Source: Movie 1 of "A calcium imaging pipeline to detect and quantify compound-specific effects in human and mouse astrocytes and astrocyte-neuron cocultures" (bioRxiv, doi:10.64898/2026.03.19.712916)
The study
The authors image calcium in cultured mouse astrocytes (alone or with neurons) and human stem-cell-derived astrocytes, and use the event-detection software AQuA to measure the brightness, amplitude, frequency, duration and area of calcium events.

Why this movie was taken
It illustrates the detection step. Left: raw fluorescence in greyscale, brighter when calcium rises. Right: the same field, dimmed, with AQuA's output; each coloured shape is one detected event, and colours only separate events. The cells are most likely mouse astrocytes, possibly cocultured with neurons, expressing membrane-targeted GCaMP6f under the GFAP promoter, but the caption does not say. The text cites this movie for both spontaneous and ATP-induced activity; no label shows whether or when ATP is added. Widefield, 40x objective; the matching figure gives 300 ms per frame. No clock is printed, and the file seems to show each image twice. Scale bar 100 µm.

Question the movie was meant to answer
Where and when does fluorescence change in the raw recording, how large are the changes, and how do the coloured shapes correspond to them?

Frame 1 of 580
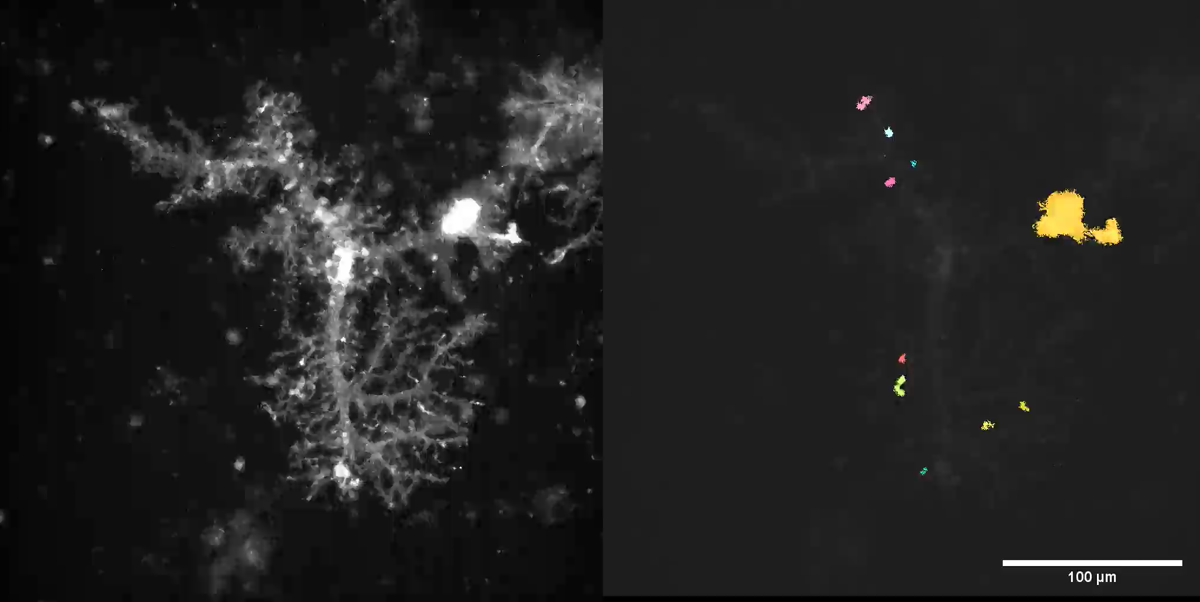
One large, highly branched cell, most likely a mouse astrocyte expressing membrane-targeted GCaMP6f, dominates the field, with part of another arbor beside it. Thick trunks divide into a fringe of fine processes spanning over 200 µm, and tethering the sensor to the membrane would explain why these thin branches are so well outlined. GCaMP brightens when it binds calcium, but resting brightness also depends on how much sensor and membrane lie in the light path.

In astrocytes generally, IP3 receptors release calcium from the endoplasmic reticulum, often after G-protein-coupled receptor activation, while small events in fine processes can also arise from calcium entry or mitochondrial efflux. ATP acting on P2Y receptors can recruit much of the cell; whether it is added here is not shown.

At this moment activity is local and patchy. AQuA marks about nine small events, mostly 5-10 µm across, scattered through the upper and lower branches, and one event about 45 µm wide covering a very bright compact body and its short extension, perhaps a neighbouring cell's soma. The bright junction of the main trunks, probably the soma, carries no event, so it is bright without a detected rise. One frame cannot give amplitudes; those need the following frames.

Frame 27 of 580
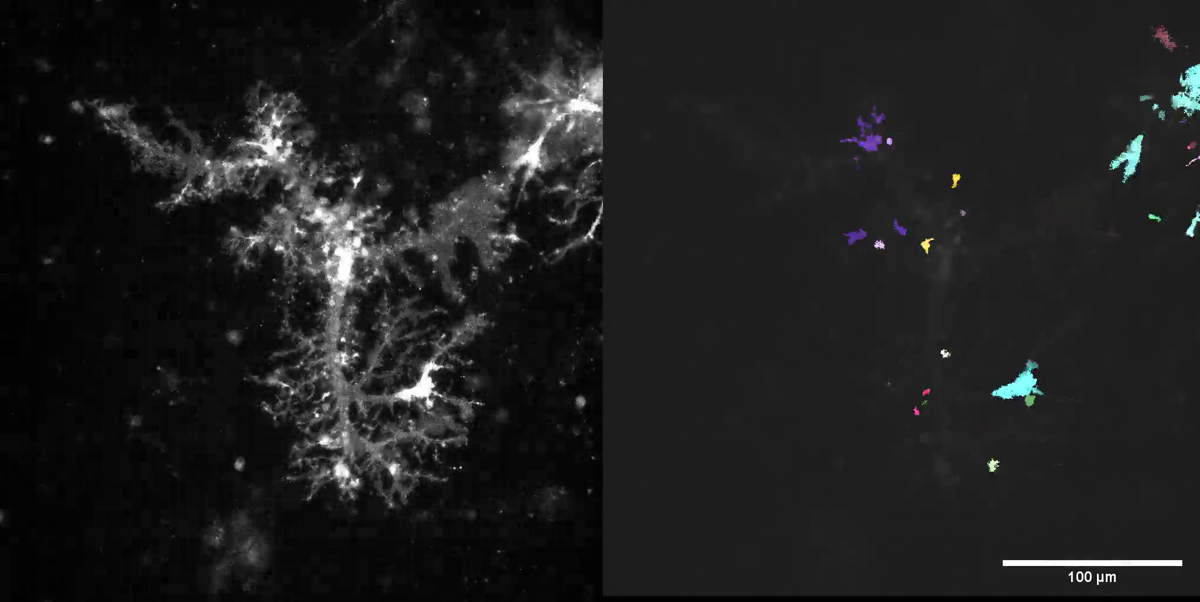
Calcium falls in one compartment and rises in others, so the astrocyte is signalling in separate domains rather than as a whole. The very bright body fades by frame 10, about 3 s at 300 ms per frame, leaving a broad, textured process. It was therefore a transient in that territory, and my suggestion of a neighbouring soma now looks unlikely. AQuA's shape breaks up and shrinks with the decay, as expected while pumps clear calcium and GCaMP releases it.

On a lower side branch, a small spot flares around frame 23 and extends along the branch to about 30 µm, probably through IP3-receptor release recruiting adjacent stores. The upper tuft and the neighbouring arbor's trunk brighten by frame 27, matched by larger shapes. These near-coincident rises could reflect a shared signal, such as ATP, or chance. The probable soma still has no substantial event. Bright areas look saturated, so the larger rises are strong but their amplitudes cannot be measured.

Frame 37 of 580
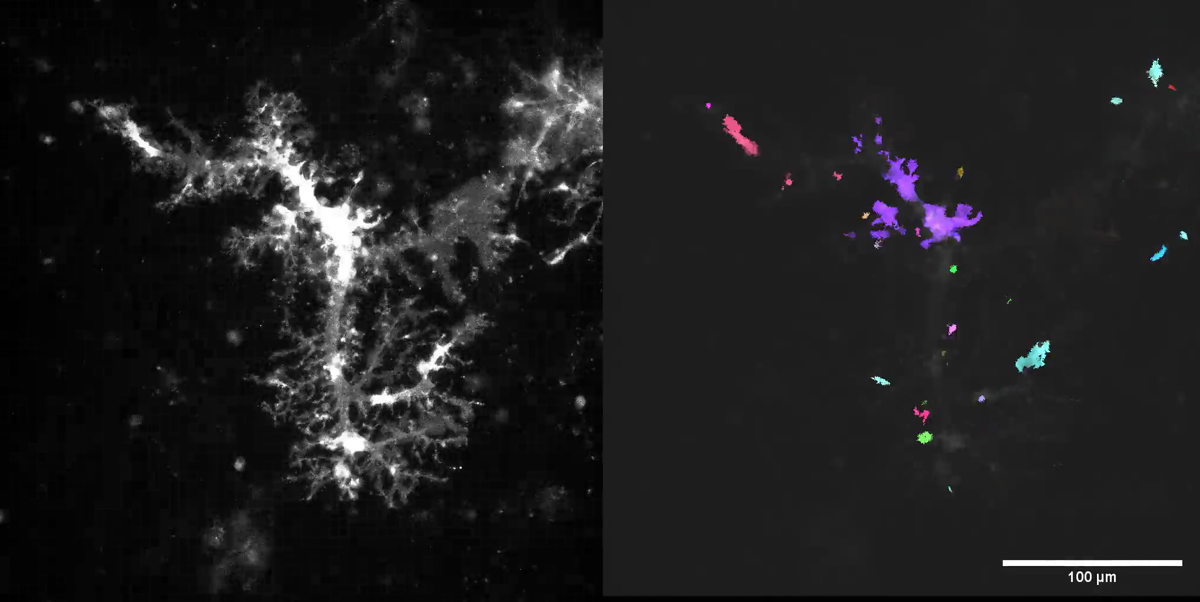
The astrocyte's upper-branch signal now spreads inward and recruits the junction just above the probable soma, so this event is no longer confined to one domain. Calcium rises below the tuft by frame 29, then in patches on side branches, and the junction joins by frame 37. That is roughly 60 µm in 2.7 s at 300 ms per frame, or about 22 µm/s. The bright soma core itself is hardly touched: AQuA covers only its upper edge. Regenerative IP3-receptor release, with calcium sensitising neighbouring receptors, probably carries the spread. Because side patches rise ahead of the junction, several foci may be merging rather than one front travelling.

On the lower side branch, the transient leaves its fading origin and moves outward, while raw fluorescence also rises toward the trunk. AQuA follows the outward part but marks only specks of the inward rise and of the bright lower hub.

The neighbouring arbor peaks near frame 30 and largely decays by 34, as a separate event starts in the far upper process. Such staggered timing weakens the case for one synchronous stimulus.

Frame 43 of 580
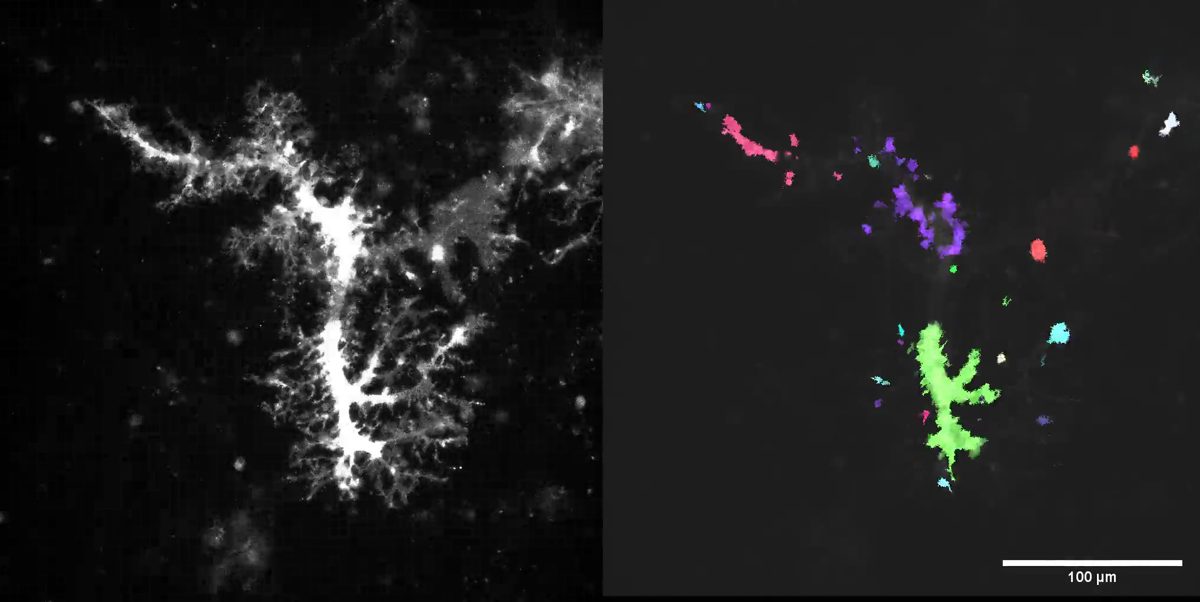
The astrocyte's lower arbor now fires its own large calcium event, built by merging foci rather than by a wave arriving from the soma. Calcium rises separately in the lower trunk, a side-branch base and the lower hub by frame 39. These foci expand, another branch joins, and by frame 42 they fuse into a territory nearly 90 µm long. IP3 produced across the arbor would probably let several stores cross threshold together. The trunk between soma and lower arbor stays dimmer, arguing against simple conduction. AQuA gives these foci one identity even before they touch.

The upper event peaks around frames 39-41, when it reaches into the upper part of the soma core, covering at most about a third of it. It then fragments and hollows at the junction above; the still-saturated raw signal hides much of that decline. The side-branch transient reaches its tip as its origin fades, the far upper event extends inward, and a compact spot ignites in the dimmer neighbour.

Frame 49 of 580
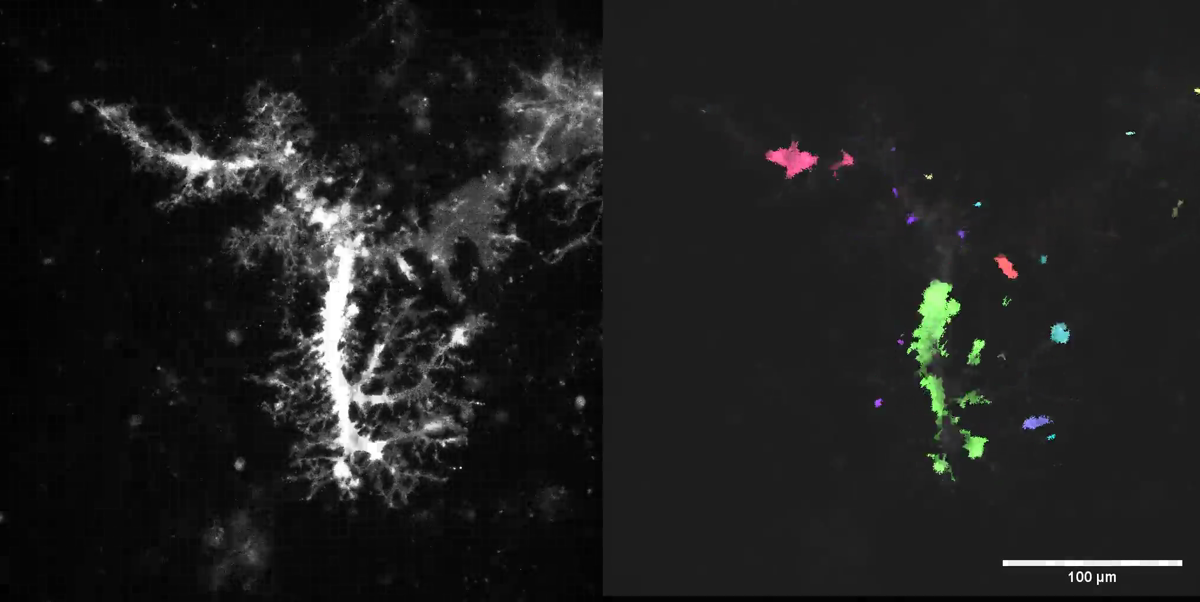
The astrocyte's lower event now becomes a travelling wave: calcium climbs the trunk toward the soma while its starting territory recovers. AQuA's leading edge advances about 23 µm by frame 49, near 13 µm/s at 300 ms per frame, and the previously dim trunk turns bright. Behind it, the event dims from frame 46 at the branch junction and then along the side branches. This corrects my emphasis on merging foci alone: they started the event, but regenerative IP3-receptor release probably carries it inward.

The event at the junction above the soma meanwhile collapses to specks, and its raw fluorescence finally falls out of saturation, while the soma core below stays as bright as at rest. That junction may resist re-entry if its IP3 receptors are inactivated or its stores depleted, but the wave's fate there is not yet shown.

The far upper transient also moves inward, its outer part fading by frame 47, yet AQuA leaves gaps in a continuously bright process. In the dimmer neighbour, activity shifts about 20 µm between two compact spots; the second brightens before AQuA marks it.

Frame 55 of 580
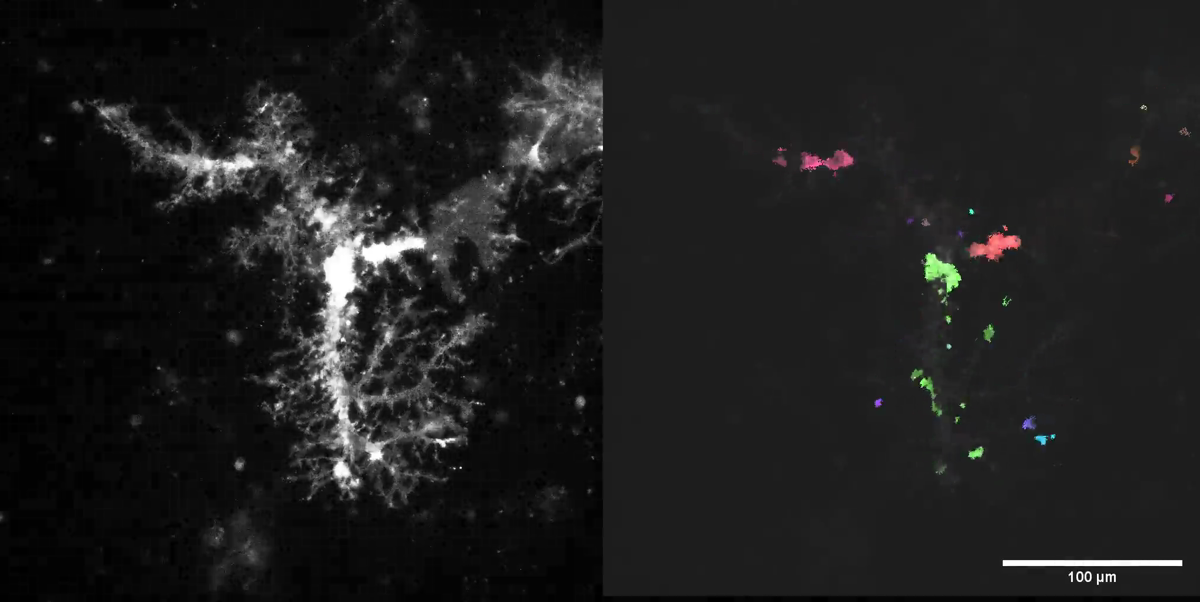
The astrocyte's lower wave enters the bright core of the probable soma as a compact pulse, with calcium recovering along the trunk behind it. AQuA's front advances about 15 µm by frame 55, near 8 µm/s, slower than before, while its trailing part breaks up and the raw trunk loses saturation. The shape now covers about 60% of the core, against a third at most during the upper event, so this is the core's first substantial rise. The junction above, which peaked about 4 s earlier, does not brighten again. It may still be refractory; the wider cytoplasm of the soma could explain the slowing.

A second signal converges from the side. The compact spot beside the junction spreads up its short process, then by frame 54 ignites a thicker process running toward the soma. That process looks continuous with this astrocyte, so assigning the spot to the dimmer neighbour was probably wrong. AQuA still separates the two events.

The far upper event fills its gap by frame 50, but its inner edge then stalls while its outer part fades. A small spot also rises in the neighbouring arbor.

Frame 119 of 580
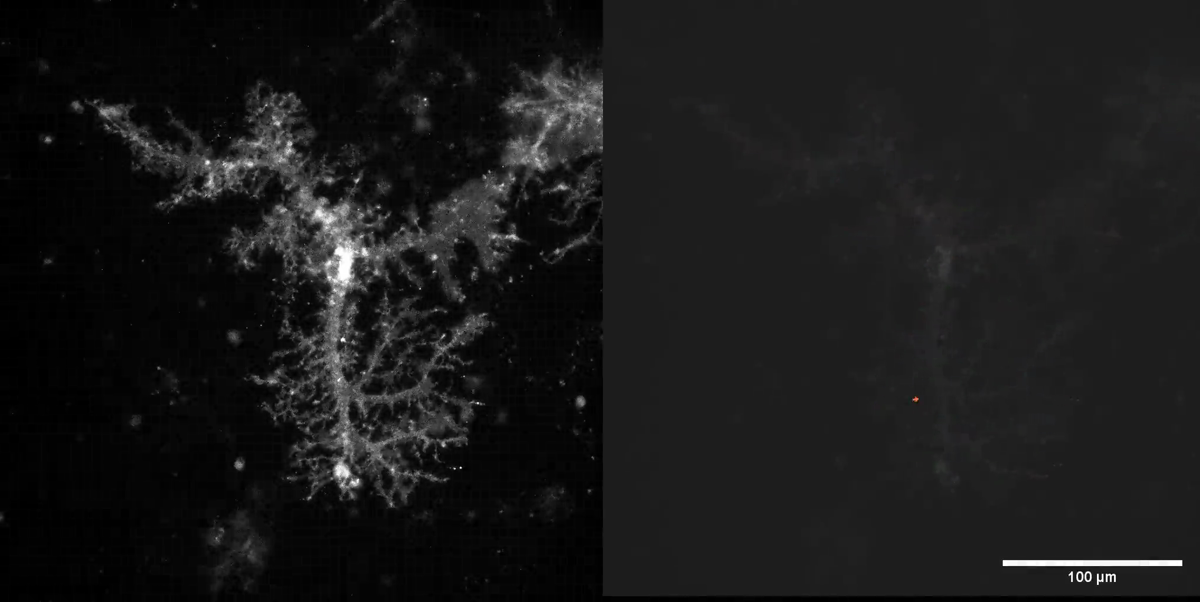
The astrocyte's side process spreads its calcium both ways, so an inward front meets the lower wave in the probable soma before the burst ends. From the patch lit at frame 54, the inward front travels about 18 µm at roughly 10 µm/s and abuts the lower wave's shape by frame 59. Together they cover about 90% of the soma core, which swells into a saturated round body. Both die there by frame 64, and the junction above stays at rest. Refractory stores above the soma, or mutual annihilation as each front meets the other's refractory wake, would explain that.

The outward front crosses into the dim sheet at about 9 µm/s and fades there near frame 72. AQuA keeps one identity along this path, but continuity within one cell and gap-junction coupling both remain possible. The soma narrows to its resting bright core by frame 76, and most branches have recovered within about 6 s, presumably as pumps refill the endoplasmic reticulum and IP3 falls.

One fine lower process outlasts everything: about 28 µm lights up, stays bright through frame 87 and fades by 108. Such slow, confined calcium probably reflects prolonged entry or poor clearance. Otherwise only micrometre-scale spots remain, down to one by frame 119.

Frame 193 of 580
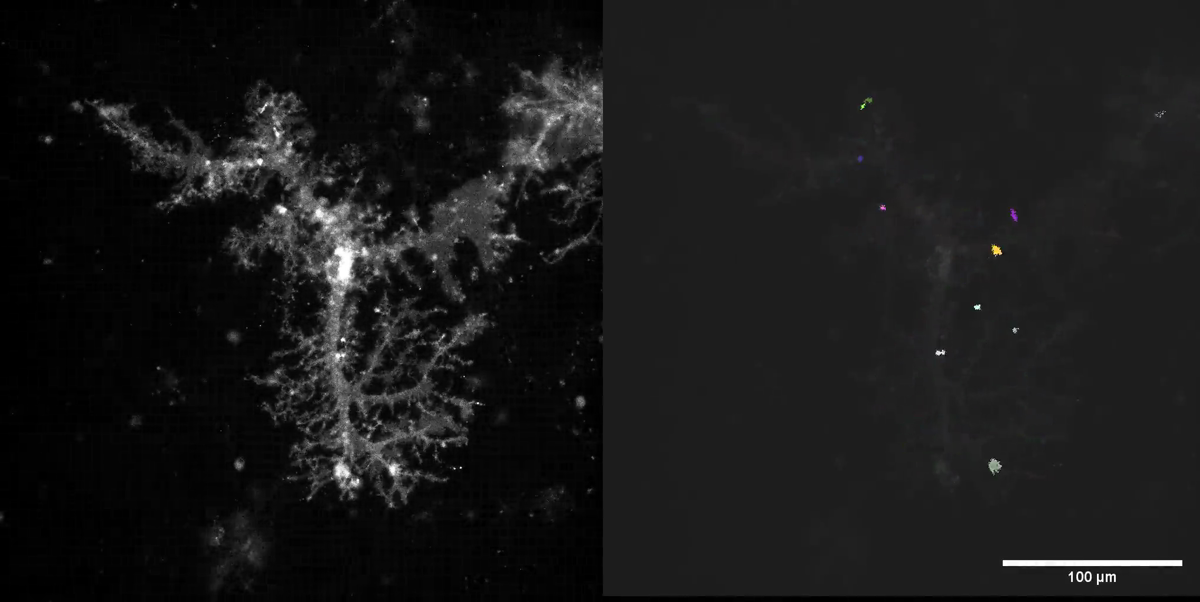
The astrocyte comes out of its lull and returns to local signalling: calcium rises at separate sites along its branches, with no cell-wide wave in the sampled frames over about 22 s. A side branch beside the probable soma flares across about 15 µm at frame 131 and has faded by 144, when part of the neighbouring arbor is active. By 156 two lower branches light up, about 10-13 µm each, and by 168 both have shrunk to specks. The soma core stays bright without a substantial event.

These microdomains probably arise from local store release, calcium entry or mitochondrial efflux that fails to recruit adjacent stores, perhaps because IP3 is low or stores are still refilling after the burst. Scattered timing fits spontaneous activity better than a bath-wide ATP response.

Some sites are persistent or recurrent. A spot beside the lower hub keeps one AQuA identity from 181 to 193, while a site on the side process reappears as a differently labelled event, suggesting repeated firing. About ten small events are active at frame 193, against one at 119.

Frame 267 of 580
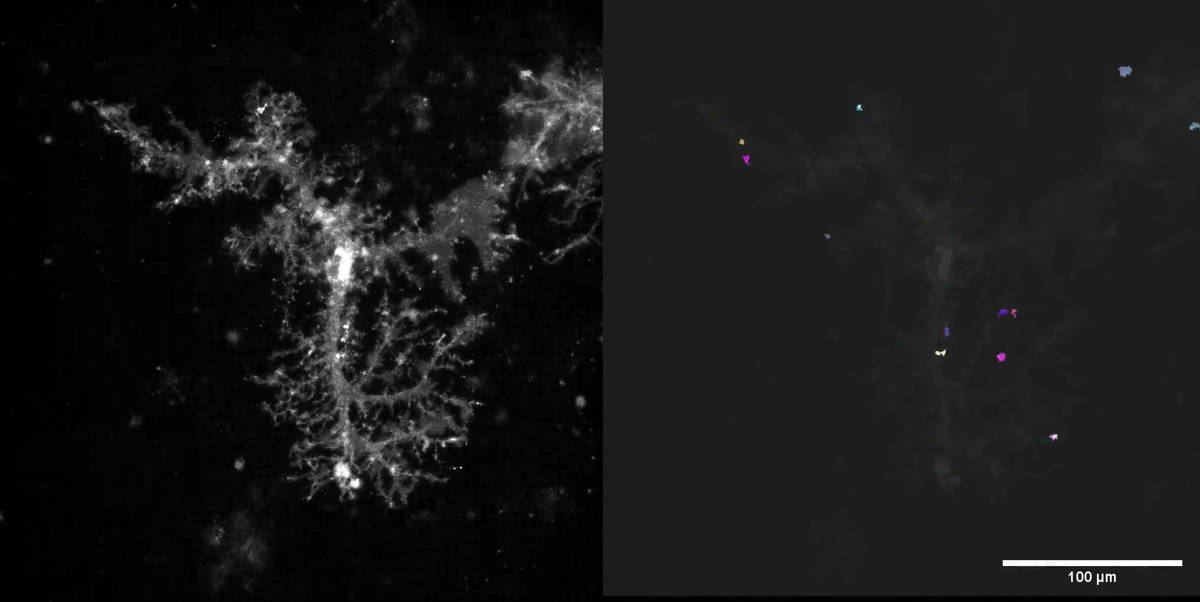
The astrocyte stays in local signalling for another 22 s or so, with calcium rising in separate microdomains and no arbor-wide wave. The largest event, over 25 µm at the base of the upper tuft and peaking near frame 208, saturates the raw signal, yet has gone by 218. A side branch left of the trunk lights along about 15 µm at the same time, then leaves only specks. Later sites include the edge of the dim sheet at 230, and the lower hub and upper rim of the probable soma at 242.

Durations differ: one tuft spot keeps its AQuA identity from 191 to 241 (about 15 s), against a median near 2 s, suggesting sustained entry or slow clearance. A trunk site marked at 193 and 205 is marked again at 267, so some membrane-store sites are probably intrinsically excitable.

About a minute after the burst, incomplete store refilling seems a less likely limit than my last note suggested; low IP3 probably keeps release from spreading.

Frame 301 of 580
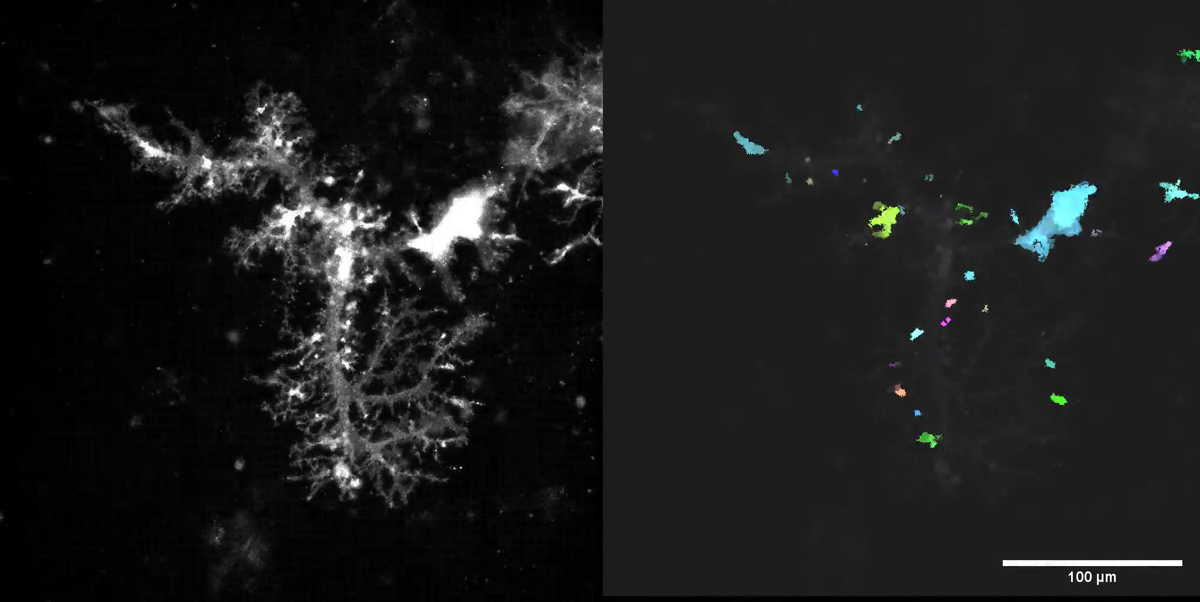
The astrocytes leave local signalling for a second burst, now in several territories. At frames 278-281, calcium flares in the upper process and then in the neighbouring arbor's trunk, about 1 s apart. The upper transient grows to about 35 µm by 290, then moves outward at several micrometres per second. A second, larger rise in the neighbour's branches peaks near 293 and largely decays by 301. Side branches left of the trunk, the tuft and processes flanking the probable soma fire separately by 290-295, while its core carries only small events.

The dim sheet ignites last: one spot and then a second focus at the base of the side process fuse and saturate across about 45 µm within roughly 1 s. Such abrupt recruitment suggests IP3-receptor release throughout one store-rich compartment. It resembles frame 1's bright body, so I dismissed a neighbouring soma too firmly.

The upper arbor and neighbour also rose together near frame 27, which makes chance less likely. Shared ATP, neuronal input or gap-junction coupling could raise IP3 in both. Bath-applied ATP fits poorly: in the same study's labelled ATP recordings most of the cell area brightens within about a second, whereas these territories fire over more than 5 s.

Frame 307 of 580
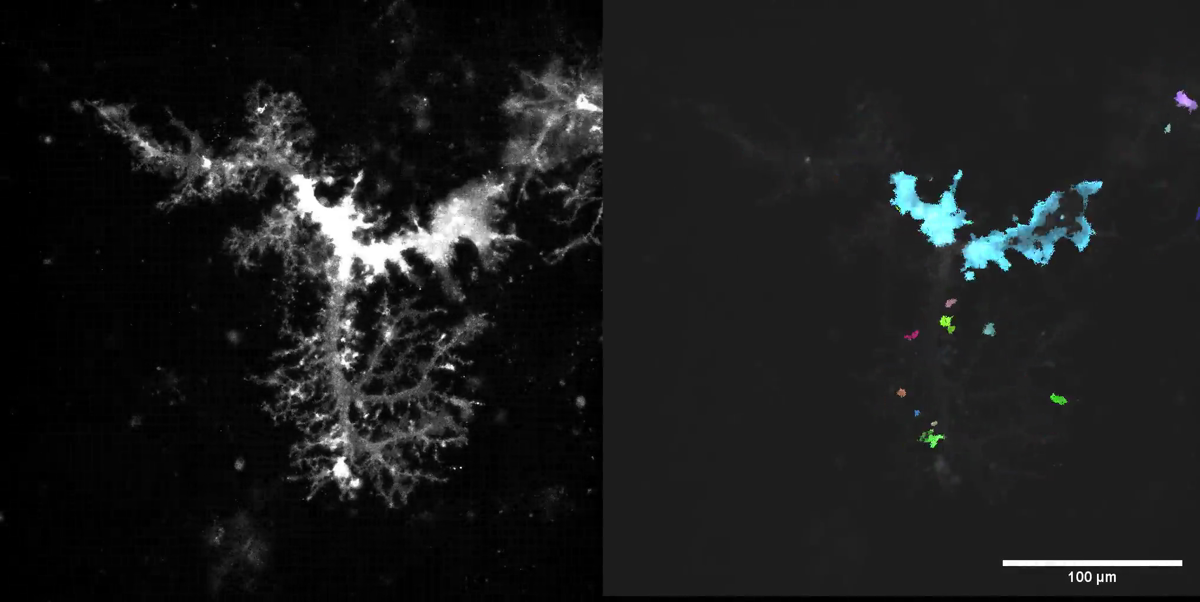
The dim sheet sends its calcium wave inward while the junction above the probable soma fires from its own foci, so two large fronts converge on the soma. AQuA's front moves about 29 µm along the side process by frame 307, near 16 µm/s, and the sheet behind it hollows from its outer part and loses saturation. In the first burst calcium left the middle of this process in both directions, so it conducts either way. This fits regenerative IP3-receptor release and favours continuity within one cell, though gap-junction coupling remains possible.

At frame 303, patches arise beside the fading side-branch event and at the junction, about 1 s before the sheet's wave gets there. They fuse and expand to nearly 60 µm from the tuft base to the upper edge of the soma core, so raised IP3 or spread from that branch is a likelier trigger than the wave. The core itself carries no event yet.

By frame 307 raw signal forms one saturated band. AQuA still leaves a narrow gap, yet already displays both territories in one colour, apparently as a single event, although they started apart. The lower hub also brightens, still unmarked, and a new spot rises in the neighbouring arbor.

